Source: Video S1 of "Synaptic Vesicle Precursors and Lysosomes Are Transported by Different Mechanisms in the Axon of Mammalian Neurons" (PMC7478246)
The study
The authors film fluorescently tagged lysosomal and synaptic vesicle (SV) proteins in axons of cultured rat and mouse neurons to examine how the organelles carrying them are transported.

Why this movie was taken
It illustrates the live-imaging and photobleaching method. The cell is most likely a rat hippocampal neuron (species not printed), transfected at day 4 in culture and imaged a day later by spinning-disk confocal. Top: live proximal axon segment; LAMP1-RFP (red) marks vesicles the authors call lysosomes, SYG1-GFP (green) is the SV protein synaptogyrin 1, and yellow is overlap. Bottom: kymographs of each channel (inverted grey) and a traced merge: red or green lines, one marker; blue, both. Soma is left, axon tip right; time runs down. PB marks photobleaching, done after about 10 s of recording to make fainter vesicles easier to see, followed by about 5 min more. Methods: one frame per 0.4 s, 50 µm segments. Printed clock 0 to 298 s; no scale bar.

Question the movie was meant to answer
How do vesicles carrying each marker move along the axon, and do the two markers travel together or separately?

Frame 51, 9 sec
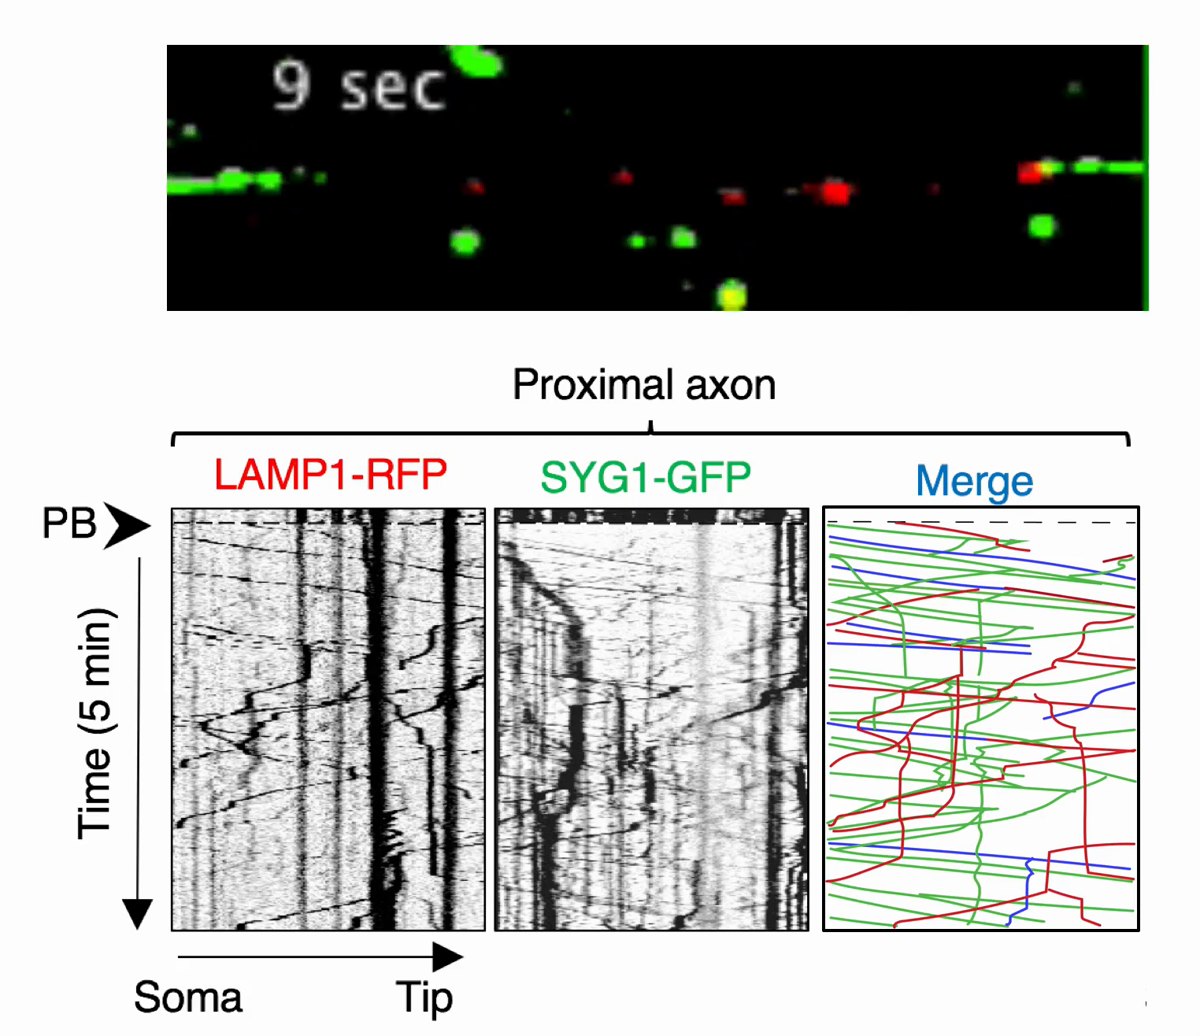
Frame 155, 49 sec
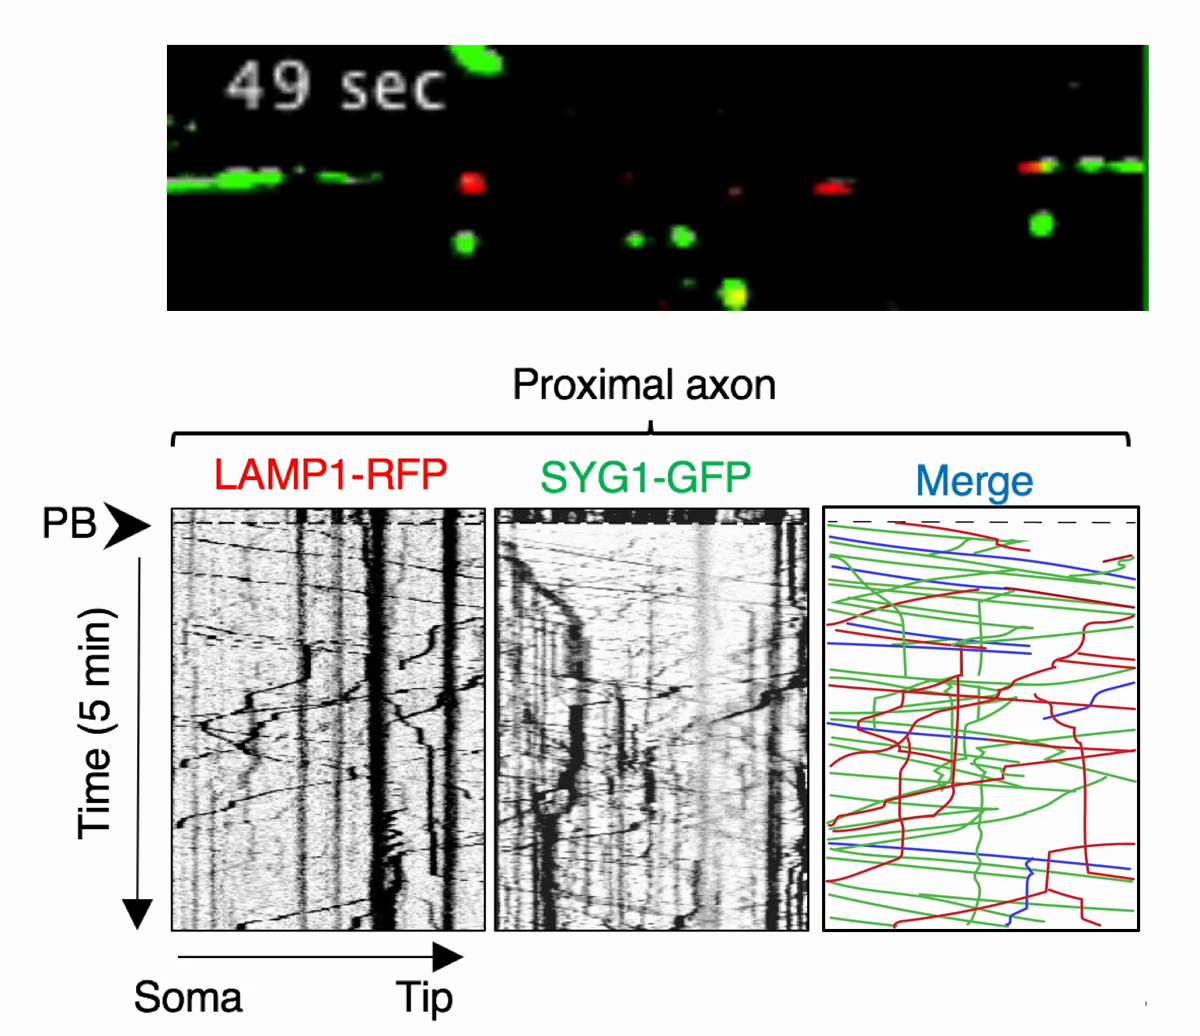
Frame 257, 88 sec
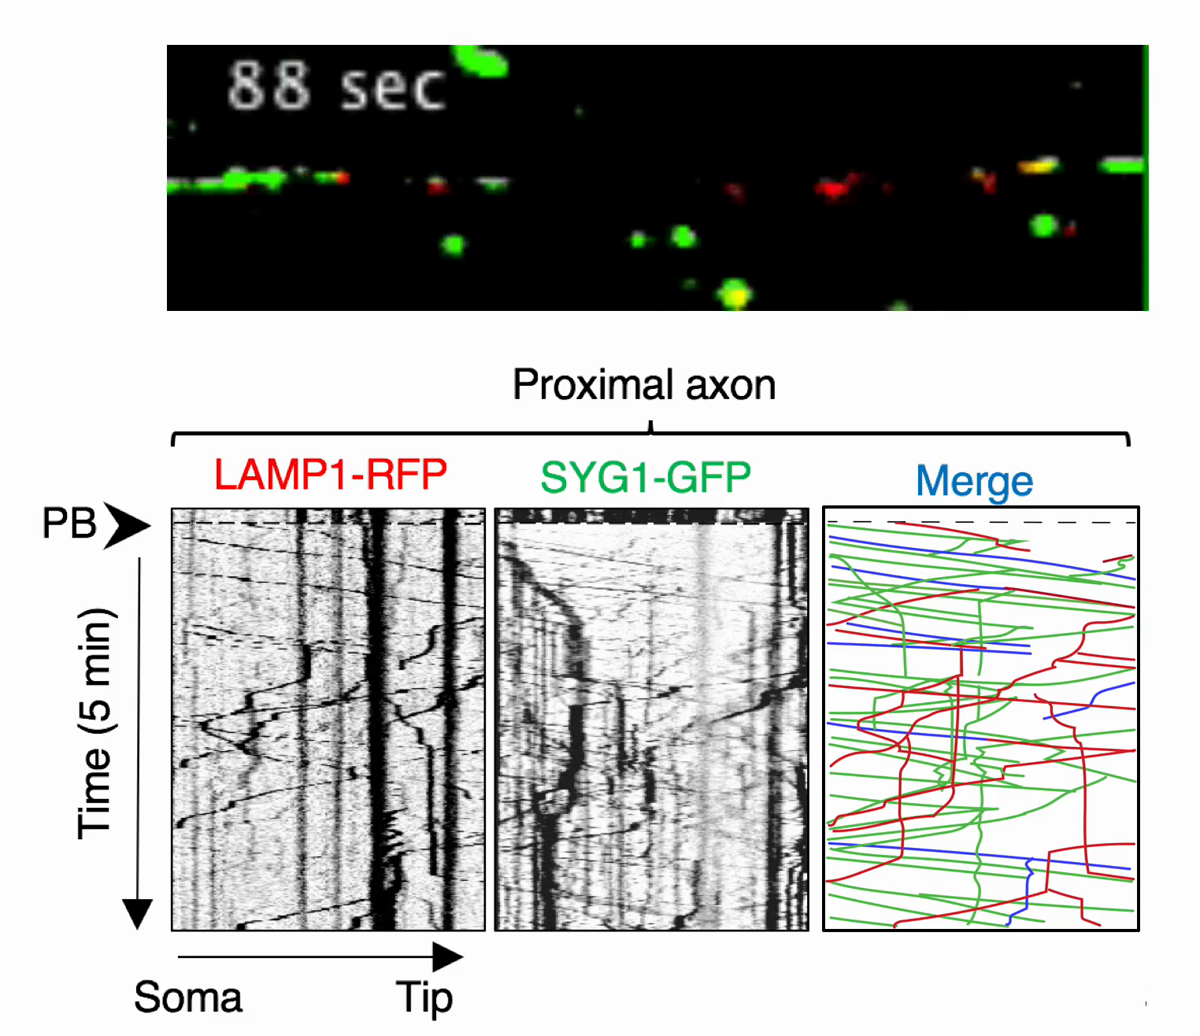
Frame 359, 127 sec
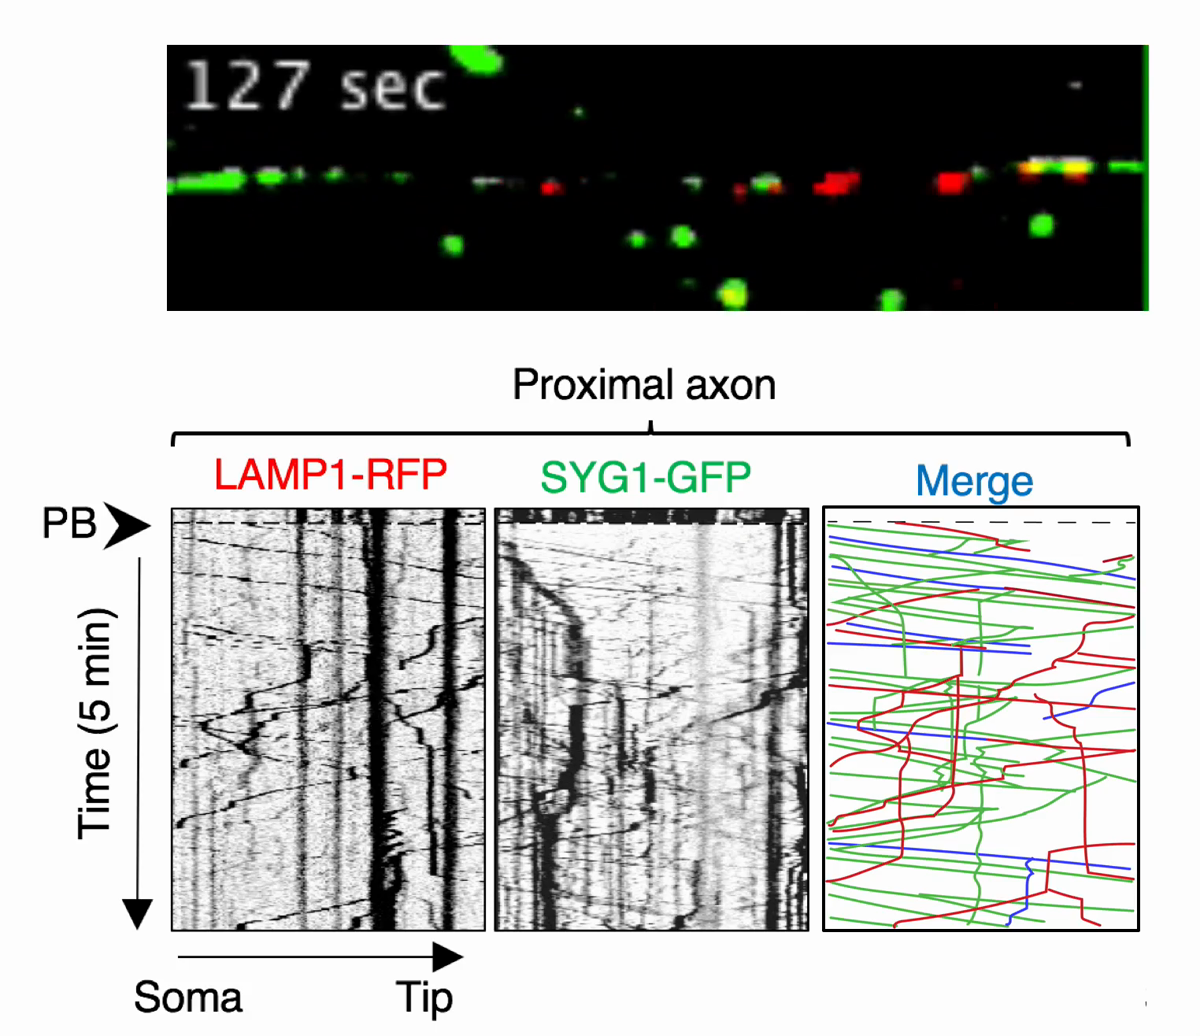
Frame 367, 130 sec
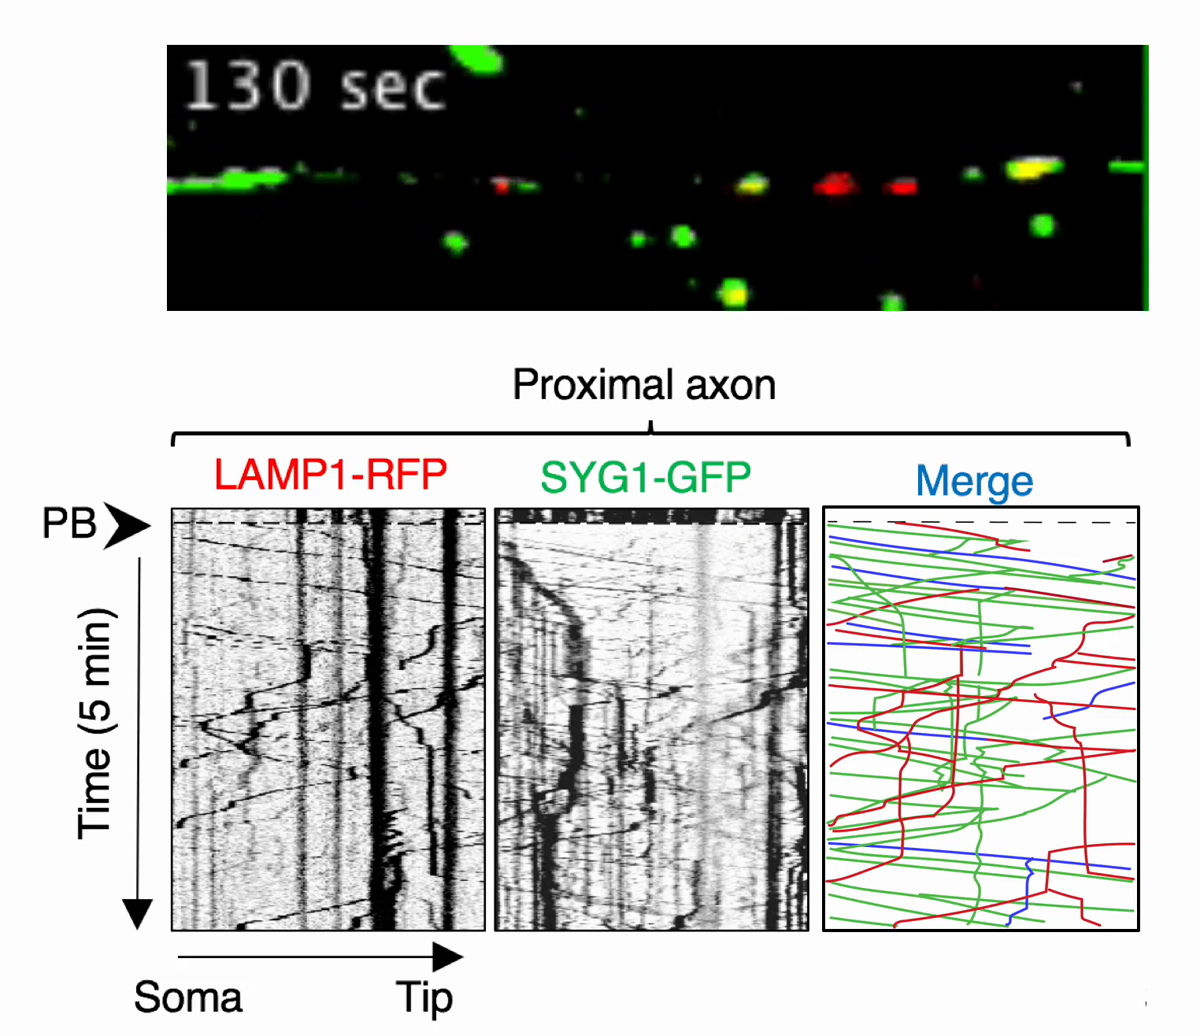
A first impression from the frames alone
The parked LAMP1 cluster sits where the probable second neurite crosses, so it may not belong entirely to this axon, or the crossing may itself be a parking site. Seen: LAMP1 organelles on the oblique route bunch at the main swelling from about 215 s. Some waver, merge with it and separate again, and LAMP1 later appears on the other side of the axon along the same line. The swelling holds LAMP1 from the start but shows little visible SYG1 after the bleach. Inference: either the parked cluster lies partly in the crossing neurite, which would trivially explain its poor SYG1 recovery, or a neurite-neurite crossing or contact stalls LAMP1 organelles in one or both processes. The first reading weakens the earlier idea that this cluster resists exchange with SYG1 carriers. The second would be a new kind of positional cue for lysosome parking.

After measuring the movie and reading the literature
Lysosomes on a slanting track stop beside cluster
In one filmed axon, three of three bright lysosomes arriving along a slanting track stopped beside an older lysosome cluster, but lysosomes also stopped elsewhere on that track, so this one movie cannot show that crossings park lysosomes.

The tests that would decide this finding, a membrane fill with depth and a count over many crossings, cannot be run: there is one cell, one crossing and no other movie.

What is seen is real. In the last third of the movie a red-only projection draws a slanting LAMP1 track through the main swelling and out on both sides. Three of three bright organelles entering from the lower right, at about 215, 236 and 264 s, stop beside the parked cluster. The red mass then wavers over about 2 µm, and LAMP1 signal there rises about 2.3-fold. Two dim objects leave to the upper left and one red object leaves along the axon.

The first reading, that the cluster belongs partly to the other neurite, is less likely but open. The cluster was there before the traffic and its centre is on the axon line, 0.5-2 µm to the soma side of the fitted crossing. With one of the fits, however, it is within about one image block of the crossing, and a faint tail already lay where newcomers later gathered. Its poor SYG1 return needs no special cause, since neighbouring bleached axon is as poor.

The second reading, that the crossing stalls lysosomes, is weak. Two of the three arrivals also stopped elsewhere on the slanting track. The one arrival followable alone stayed separate about 35 s, against occupancies up to 31 s elsewhere. At least two axonal LAMP1 carriers ran through the swelling in about 5-7 s. In its favour, one axonal carrier joined the cluster at about frame 662, and some around frames 240-300 were not clearly seen to leave, though the bright cluster could hide them. A branch point also remains possible.

The paper shows this cell in Figure 1B. The straightened kymograph holds the late zigzag but hides that it comes from an off-axis track, and static vesicles were left out. The searched text does not mention a crossing neurite.

The nearest work opened shows LAMP1 lysosomes stalling at dendritic actin patches; amphisomes stop at boutons and parked organelles slow others. What is left as new is one example where a second process meets an axon, with cause unknown. The practical lesson, for this movie, is that off-axis material can enter an axon's kymograph.

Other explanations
1. Cluster lies partly in the crossing neurite. For: within about 2 µm, perhaps one block, of the crossing; no depth information. Against: axon-aligned, present before route traffic. Not needed for poor SYG1 return, which neighbouring axon shares. About 25%.
2. The crossing or contact stalls organelles. For: 3 of 3 arrivals stop; one axonal carrier moving toward the soma joins at about frame 662; some axonal LAMP1 carriers at frames 240-300 reach the cluster and are not clearly seen leaving, which may be stopping or loss against its bright band. Against: 2 of 3 arrivals also stopped elsewhere. B, the only arrival followable alone, stayed separate about 35 s (645-735), little more than the longest occupancy elsewhere (31 s at x 830-860; 21-24 s at x 500-560). The 74 s at x 710 mixes objects. At least two axonal LAMP1 carriers passed without stopping, in about 5-7 s (left side 113-117 then right 127-135; 175-179 then 193-195). About 10-15%.
3. Branch point of the same axon. For: one object leaves along the axon after newcomers gather. Against: a route on both sides suits a crossing; that exit could be the axonal carrier that joined at 662, as the authors' trace draws it. About 20%.
4. Ordinary pausing (parked organelles, actin, microtubule ends, bouton) coinciding with the meeting point. For: stops along the whole route; known in print. About 40%; the preferred cause.
5. Artefact. Against: static spots hold still, tracks are continuous. 134 of 424 successive decoded pairs are near-duplicates, consistent with frame-rate padding; after frame 809 the image is frozen. Under 3%.

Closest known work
Nearest opened: PMC6669925 (passages read): LAMP1 lysosomes stall at actin patches in dendrites, often at shaft synapses. Same: LAMP1 organelles stop at fixed places. Differs: mature dendrites, actin marked, no crossing test.
PMC6884526 (passages read): amphisomes moving toward the soma preferentially stop at boutons; same axon, boutons marked.
PMC6823667 (passages read): review citing Che et al. 2016 (PMC4695265, not opened) that cargo slows at stationary organelles; applies only if both are in one process.
PMC7873188 (passages read): synaptic vesicle precursors pause at microtubule ends, in worms.
PMC8748971 (passages read): lysosome-filled swellings form and resolve over hours in JIP3-deficient neurons.
Left as new: only one example of such pausing where a second process meets an axon. Ten searches of titles and abstracts showed no paper on parking at neurite crossings; a limited search.

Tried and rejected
Poor SYG1 return as a mark of the cluster: rejected, neighbouring axon is as low or lower. Small SYG1 values under bright red are unreliable (mean green 4.5 in the cluster, 8.7 on oblique movers). Longer stay at the crossing from the 74 s occupancy: withdrawn, the bin mixes objects. Clean separation of old and new masses: withdrawn, a tail was there before. Wavering along axon or oblique line: undecidable, 40 px along the oblique changes height by about 8 px. Which arrival left along the axon: undecidable, clipped intensities and an axonal arrival at 662. Brightness matching: only a rough trend; the blob query on the axon arm sometimes picked static spots, so the axonal arrival is taken from a check.

